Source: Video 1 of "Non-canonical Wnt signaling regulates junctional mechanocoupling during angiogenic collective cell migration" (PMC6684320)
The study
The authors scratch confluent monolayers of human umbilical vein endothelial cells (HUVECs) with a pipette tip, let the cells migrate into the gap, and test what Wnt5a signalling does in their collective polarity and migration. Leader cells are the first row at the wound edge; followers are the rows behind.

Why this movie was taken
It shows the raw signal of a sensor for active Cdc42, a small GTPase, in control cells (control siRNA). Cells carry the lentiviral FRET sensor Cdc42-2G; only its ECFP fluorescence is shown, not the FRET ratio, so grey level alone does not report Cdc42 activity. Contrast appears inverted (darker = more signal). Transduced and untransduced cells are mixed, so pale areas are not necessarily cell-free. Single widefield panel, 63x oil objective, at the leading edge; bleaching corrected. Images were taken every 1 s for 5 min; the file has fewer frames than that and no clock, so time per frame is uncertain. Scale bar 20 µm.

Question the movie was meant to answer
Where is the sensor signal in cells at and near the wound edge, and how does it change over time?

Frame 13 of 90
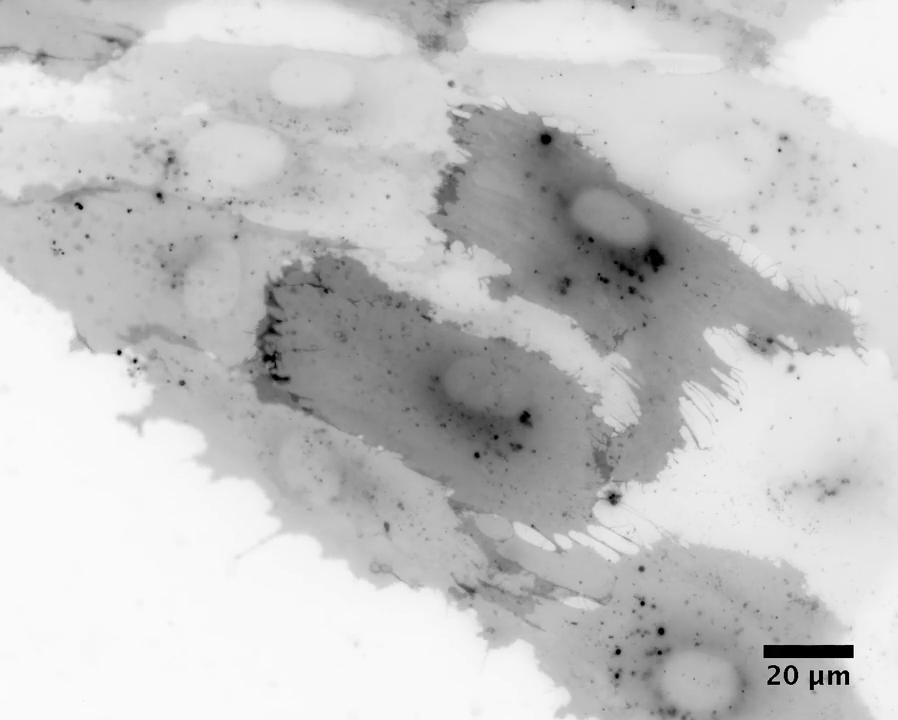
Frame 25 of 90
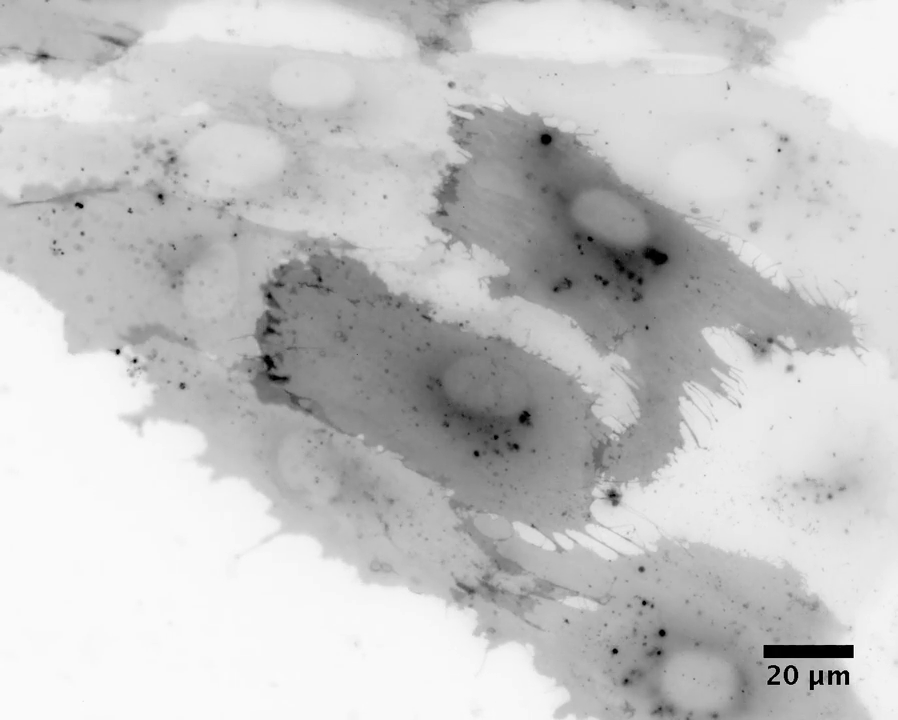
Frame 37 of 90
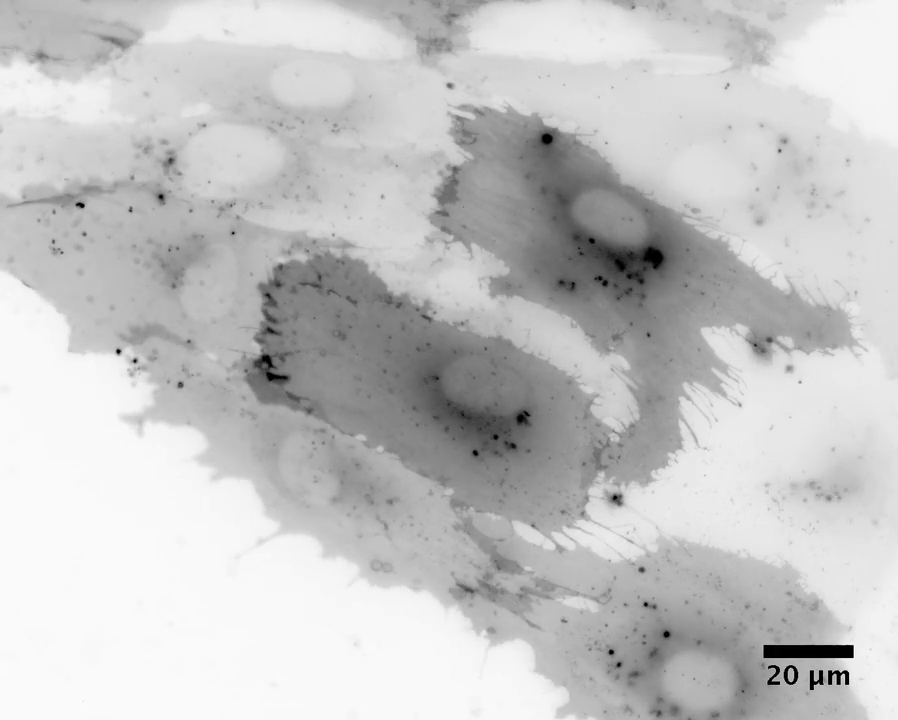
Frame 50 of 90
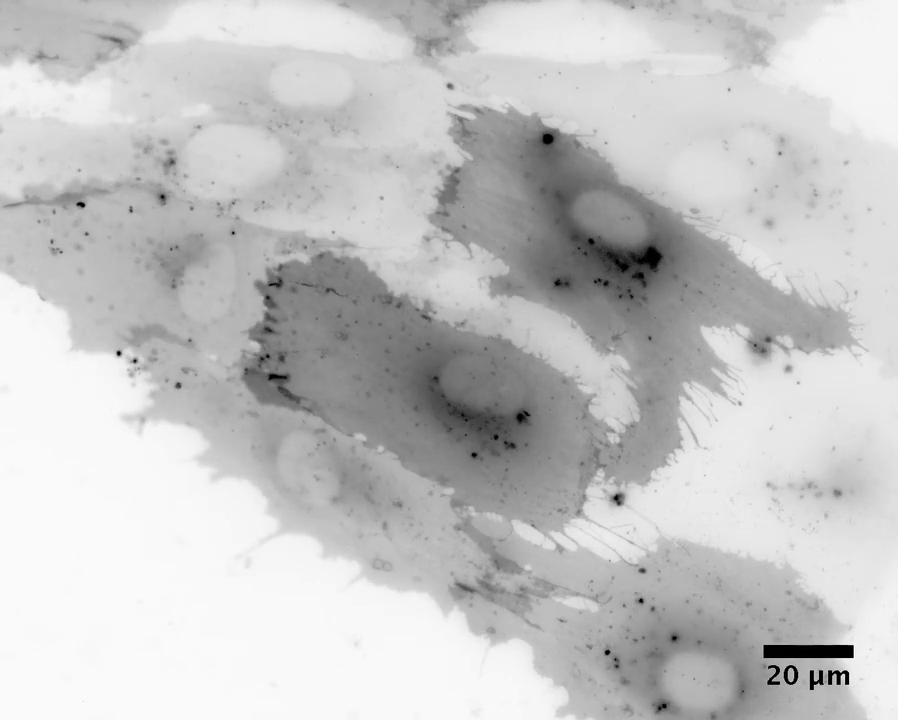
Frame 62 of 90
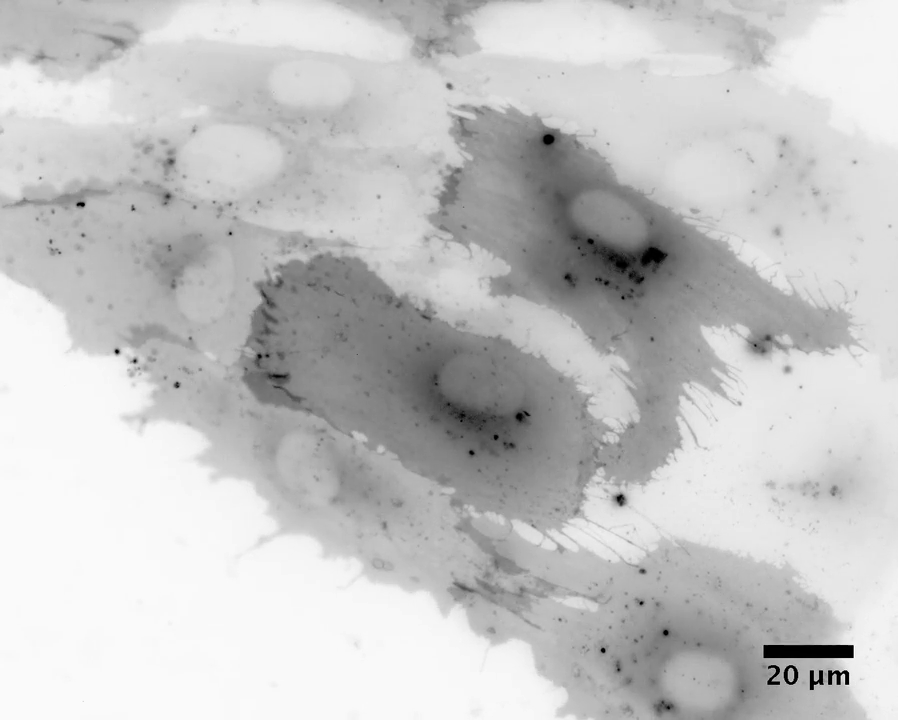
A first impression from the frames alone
Follower's rear retracts before its leader-facing end protrudes. Seen: the end away from the leader withdraws fastest around frames 13-50, while the lobe across the leader spreads mostly around frames 50-75 and is half withdrawn by frame 87, when the rear has nearly stopped. The folds at the leader contact thin during rear withdrawal. Known: in isolated fibroblasts, tail release can trigger protrusion at the front. Inference: rear release may lower tension or free folded membrane, so a follower inside a sheet could show the same rear-to-front coupling. One cell and one cycle cannot separate this from coincidence.

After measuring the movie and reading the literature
Follower's rear retracts, then one front lobe spreads
In one blood-vessel cell just behind a wound edge (1 of 1 measured), the back end pulled in mostly before the largest front lobe spread across its neighbour, but the other front lobe grew while the back was still pulling in, so this single cell cannot show whether one end triggers the other.

The tests that would decide the idea are missing: many followers with both edges tracked, followers without rear withdrawal, and cutting of the rear bridges. What follows is one follower, with no independent repeat.

A bright follower lies behind the leaders in this control movie. One end contacts a leader and carries dark folds; the opposite end draws away from its neighbours, leaving thin fibres. The reader proposed that the rear withdraws first and the leader-facing end spreads second, perhaps because rear release frees tension or membrane.

The order is partly there. Among 72 distinct frames, the rear edge withdraws 29 pixels, about 6.6 um, and decelerates: half by about frame 23, 84% by frame 50. It was moving before frame 13. The upper lobe at the leader contact rises mainly at frames 50-63, peaks at 65 and has lost half by 87, as described. The whole leader-facing end also gains fastest at 50-63.

It does not hold for every part of the front. The lower lobe grows fastest at 30-40 and reaches half at 33, overlapping rear withdrawal. If the rear is measured as exposed area, its half-time moves to about frame 38, after that lobe's. So one of two lobes follows the rear clearly. The folds shrink from the first frames and continue after the rear slows, so they do not mark rear release.

Comparisons are weak. The lag correlations do not beat surrogates (p 0.07-0.22), but one event gives little power. The leaders' free edge makes bursts of 203-357 square pixels against 353 for the follower; however, those boxes hold two to three times more edge, and the leaders' rears were not measured. Per edge length the follower's lobe is larger, which counts against calling it routine.

Front lamella texture moves less than a pixel while nucleus and rear texture shift 2-4 pixels frontward, so the lobes are local spreading during a slow forward step. I favour flickering lamellipodia on a translocating follower (60%), with a common cause (20%) or rear-to-front coupling (15%) still possible. These are inferences; neither cause nor mechanism was tested.

The other control movies show the same cell; the siWNT5a movie was viewed but not measured. The source paper uses this recording for Cdc42 signal at junctions and scores cryptic lamellipodia orientation in static images; I found no rear-front timing in what I read. The nearest opened paper reports rear-first order in isolated Dictyostelium leaving a repellent; overlapping lamellipodia at HUVEC poles are also known. At most this is one suggestive example of a known kind.

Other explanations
1. Common cause (whole-cell forward translocation, or one contractile or polarity change) driving both ends, about 20%. For: nucleus, perinuclear and rear texture shift frontward by 2-4 px; lower lobe overlaps rear withdrawal. Against: front lamella texture moves under 1 px, so the lobes themselves are local spreading.
2. Rear release lowers tension or frees membrane and so permits front spreading (the proposed coupling), about 15%. For: upper lobe and total front area rise after the rear's fastest phase; folds shrink. Against: lower lobe overlaps the withdrawal, folds shrink from the first frames and go on after the rear slows, lags differ and are not significant. Tension was not measured.
3. Artefact or other, about 5%. Drift and repeated frames do not explain the edge motion. Fold darkness may partly reflect bleach correction or focus; front lamella grey is steady (133-137), but other patches darken slowly (leader patch 156 to 144), though outside the boxes used for the lobes.
All percentages are judgement.

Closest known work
Nearest opened: PMC5863766 (passages): Dictyostelium in a repellent begins with rear retraction and the front protrudes later (+30 s in one kymograph). Same order; differs in isolated amoeboid cells, an imposed cue and many cells. What is left as new is only one uncontrolled example in a follower inside an endothelial sheet.
PMC5738342 (opened, passages): HUVEC form repeated JAIL lamellipodia overlapping the neighbour, large at both cell poles; same kind of front lobe, not timed to the opposite end in the passages read.
PMC13404086 (opened, passages): highly folded asymmetric junctions extending into followers; relevant to the dark folds only.
PMC4900667 (opened, passages): raised membrane tension limits actin assembly in neutrophils; mechanism for the coupling rival.
PMC10881163 (opened, passages): describes mesenchymal tail retraction as abrupt and often passive.
PMC4320108 (abstract opening only): frequent local lamellipodia in confluent endothelium.
PMC6159904 (engulfed cadherin fingers): could not be opened. Fibroblast retraction-induced spreading is recalled, not found in the searches.

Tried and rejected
Drift and repeated frames as causes; every fifth frame dropped. Front-mask threshold changed, similar timing. Rear exposed area: kept as a second measure, it puts the rear later than edge position does. Cross-correlation with surrogates: no significant lag, low power. Leaders' free edge as comparison: boxes longer and leader rears unmeasured, so not a matched control. Second expressing cell (upper right): thresholded boxes mostly lose area and include interior grey changes, so not used as a second case. Videos 2 and 3: same cell, not replicates. Video 4: not measured.

